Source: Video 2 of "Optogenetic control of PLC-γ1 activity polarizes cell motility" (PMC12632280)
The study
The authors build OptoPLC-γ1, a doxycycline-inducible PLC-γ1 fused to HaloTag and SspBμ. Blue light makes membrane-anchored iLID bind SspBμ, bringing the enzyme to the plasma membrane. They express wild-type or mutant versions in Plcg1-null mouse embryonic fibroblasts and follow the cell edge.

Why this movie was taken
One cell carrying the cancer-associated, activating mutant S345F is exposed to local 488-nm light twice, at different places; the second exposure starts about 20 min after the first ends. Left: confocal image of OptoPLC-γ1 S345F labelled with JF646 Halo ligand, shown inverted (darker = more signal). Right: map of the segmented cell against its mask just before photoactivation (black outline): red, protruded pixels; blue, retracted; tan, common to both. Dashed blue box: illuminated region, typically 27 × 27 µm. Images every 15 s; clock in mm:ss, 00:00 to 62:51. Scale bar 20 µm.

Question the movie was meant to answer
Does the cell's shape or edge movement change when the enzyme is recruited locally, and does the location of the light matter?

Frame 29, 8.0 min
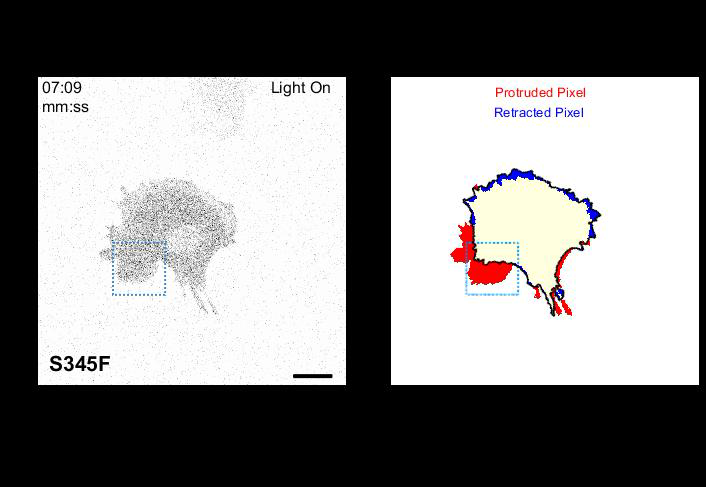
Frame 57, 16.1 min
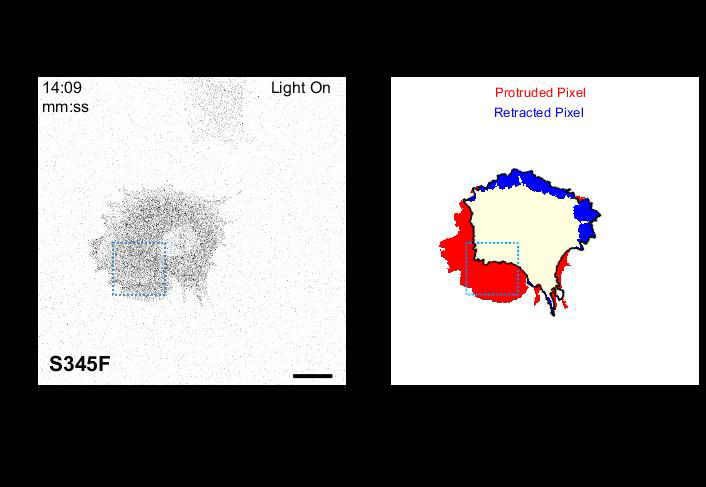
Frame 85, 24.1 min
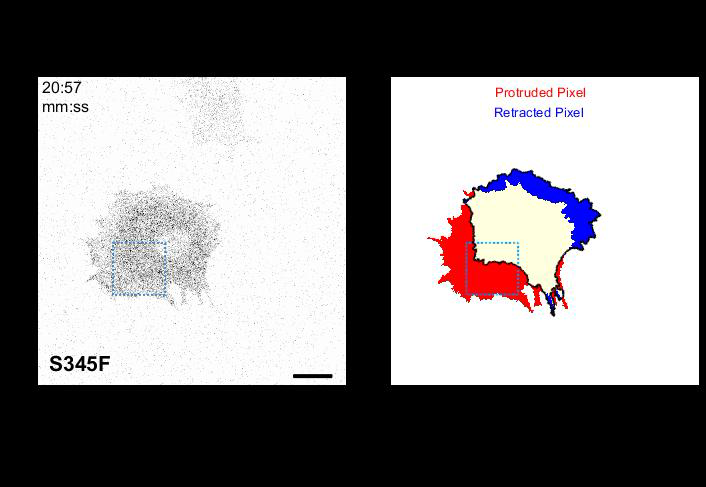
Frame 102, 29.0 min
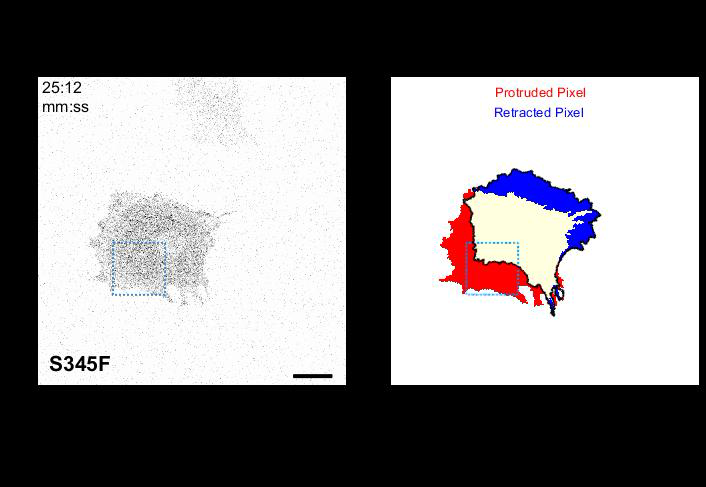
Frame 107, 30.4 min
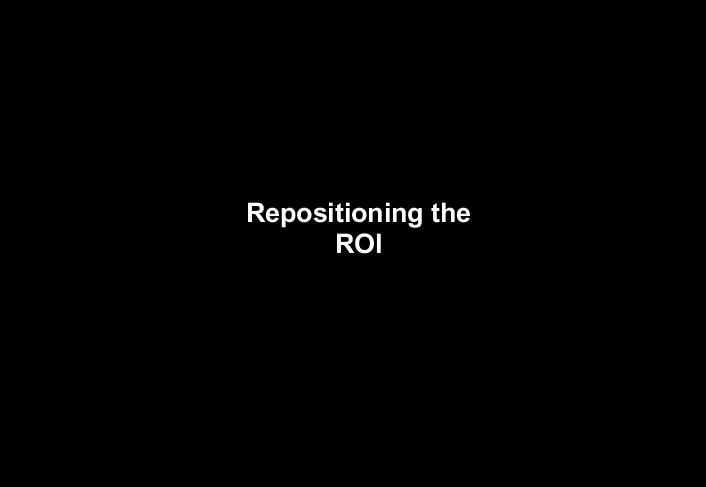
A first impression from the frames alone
Protrusion runs beyond the membrane enriched in enzyme, and at the second site begins there. Seen: in the first exposure the flank outside the box advances although its label is sparser than the body's. In the second, the largest early gains (42:33 to 44:48) lie at the two corners outside the box, while the lit concave edge barely moves. Inference: the unit that sets protrusion is wider than the recruitment patch. A diffusible product (diacylglycerol), a calcium or actin signal, or a mechanical constraint that hands the response to the easiest neighbouring edge could do this. Direct activation by scattered light is possible, but the sparse label argues against much recruitment in the flank.

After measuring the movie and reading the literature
Lit inward-curving edge advances after its unlit corners
When an activated enzyme is recruited with light to one part of a fibroblast, the cell also grows just outside the lit box, and in one of this cell's two exposures, where the lit edge curved inward, the spiky corners beside the box grew several minutes before the lit edge did.

The reader saw two things: growth beyond the enzyme-enriched membrane, and, at the second site, growth that begins there. Both are in the pixels, the second in 1 of 2 exposures of this one cell.

In the first exposure the lit corner leads. The box gains 57 µm² by 2.25 min with nothing just outside; the 0-5 µm band follows about a minute later and the 10-15 µm band about four minutes later. In the second the order reverses. By 4 min the lit concave edge has gained 19 µm² and the strip within 15 µm outside 149; the lit edge then catches up (307 by 17.5 min). Much of the early corner gain is webbing between existing spikes, and there is more edge outside, so per unit edge the difference is about twofold. Both corners were still before this light, although the same side had advanced by itself before the first.

Is the flank free of enzyme? Not next to the box. In one lipase-dead cell, which does not protrude, enrichment falls from 2.58-fold inside to 1.75 at 1.5-4 µm, 1.33 at 4-7 and 1.05 at 7-10. In our cell the rim 0-5 µm outside rises like the lit rim, but hardly at 5-15 µm. Sparse label is a poor argument near the box and a fair one further out.

Why corners first is untested: nothing here shows actin, adhesion or lipid products. Growth outside the box recurs in 4 of 4 other single-box S345F cells without drug and is small with Halo, wild type or lipase-dead enzyme. A clear start outside recurs in 1 of 4, in Video 6, whose lit edge is also spiky and concave; one more is ambiguous. In Video 3 a wide box lights a concave edge together with its corners, and the corners still go first. So corners lead in 3 of 3 exposures I judged concave by eye, lit or not, and I favour geometry at about 55%. Against it, a Gö6976 cell with a fairly straight edge also gained slightly more outside at first. Calcium alone or conventional PKC alone is unlikely to carry the reach, from one treated cell each.

The paper covers most of this. It says protrusion is 'within and proximal to' each box and that the second box sat on inward curvature considered refractory. Its velocity map for this cell shows early red along both box borders with an almost blank centre. The order is not put in words, and recruitment against distance is not measured. The finding is real and modest: the authors' own figure, read closely.

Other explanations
1. Recruitment wider than the box (lit anchor diffusing, or scatter). The spread is seen, its cause is not: lipase-dead H335A (1 cell) early fold is 2.58 in the box, 1.75 at 1.5-4 µm, 1.33 at 4-7, 1.05 at 7-10; Halo (1 cell) 2.30/1.50/1.10/1.03. It removes the 'sparse label' argument for the nearest ~5 µm, but hardly explains growth at 5-15 µm in exposure 2, where enrichment is at most 1.11x early. Contributor about 50%; sole cause of the order about 10%.
2. Diffusible product or second messenger. BAPTA-treated S345F (1 cell) still spreads outside (145 µm² at 0-10, 171 at 10-20 µm) and so does one Gö6976 cell (125), so calcium alone or conventional PKC alone is unlikely. Diacylglycerol by other routes and PIP2 loss are untested. Contributor about 30%. The lipase-dead cell shows that lipase is required for protrusion, not how far its product travels.
3. Spontaneous advance of the fibre cluster. Seen before light in exposure 1; in exposure 2 both corners were flat and moved after light. About 20% for part of the lower corner.
4. Perimeter and webbing. Real; reduces 5-fold or more to about 2-fold, does not remove the order.

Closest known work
PMC12632280 (source; the only paper opened): same cell, protrusion 'within and proximal', concave site called refractory with citations, velocity map showing the order. Left as new: the order in numbers and a rough recruitment-versus-distance profile.
Abstracts only, not opened: PMC6240110 (Rac1 and Cdc42 gradient shaping by optogenetics; active Rac1 extends more widely than Cdc42; different pathway, no concave edge in the abstract). PMC4029798 (photoactivatable Rac1 in PC-3 cells; local light induces lamellipodia; no inside/outside order in the abstract). PMC4167701 (lamellipodia and filopodial adhesions in spreading fibroblasts; not optogenetic). PMC12113259 (optogenetic RhoA GEF; retraction or protrusion).
The papers the source cites for refractory concave edges (its refs 12, 44, 45) were not found in the open search, so prior reports of a corners-first order cannot be excluded.

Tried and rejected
First intensity-by-distance script failed on array size, rerun as a check. Recruitment profiles for the Halo cells of Videos 4 and 5 and the Video 5 DMSO cell are discarded, because the box was misdetected or misaligned (large shifts); Video 6 WT aligned but shows little enrichment (1.14 in the box), so the distance profile rests on 2 cells. Late label folds in the main movie are not used, because the far reference region is vacated as the rear retracts. Label is display-scaled 8-bit, so folds are relative. Light-triggered long-range growth of the tail in exposure 1 was considered and rejected, because it began before light.

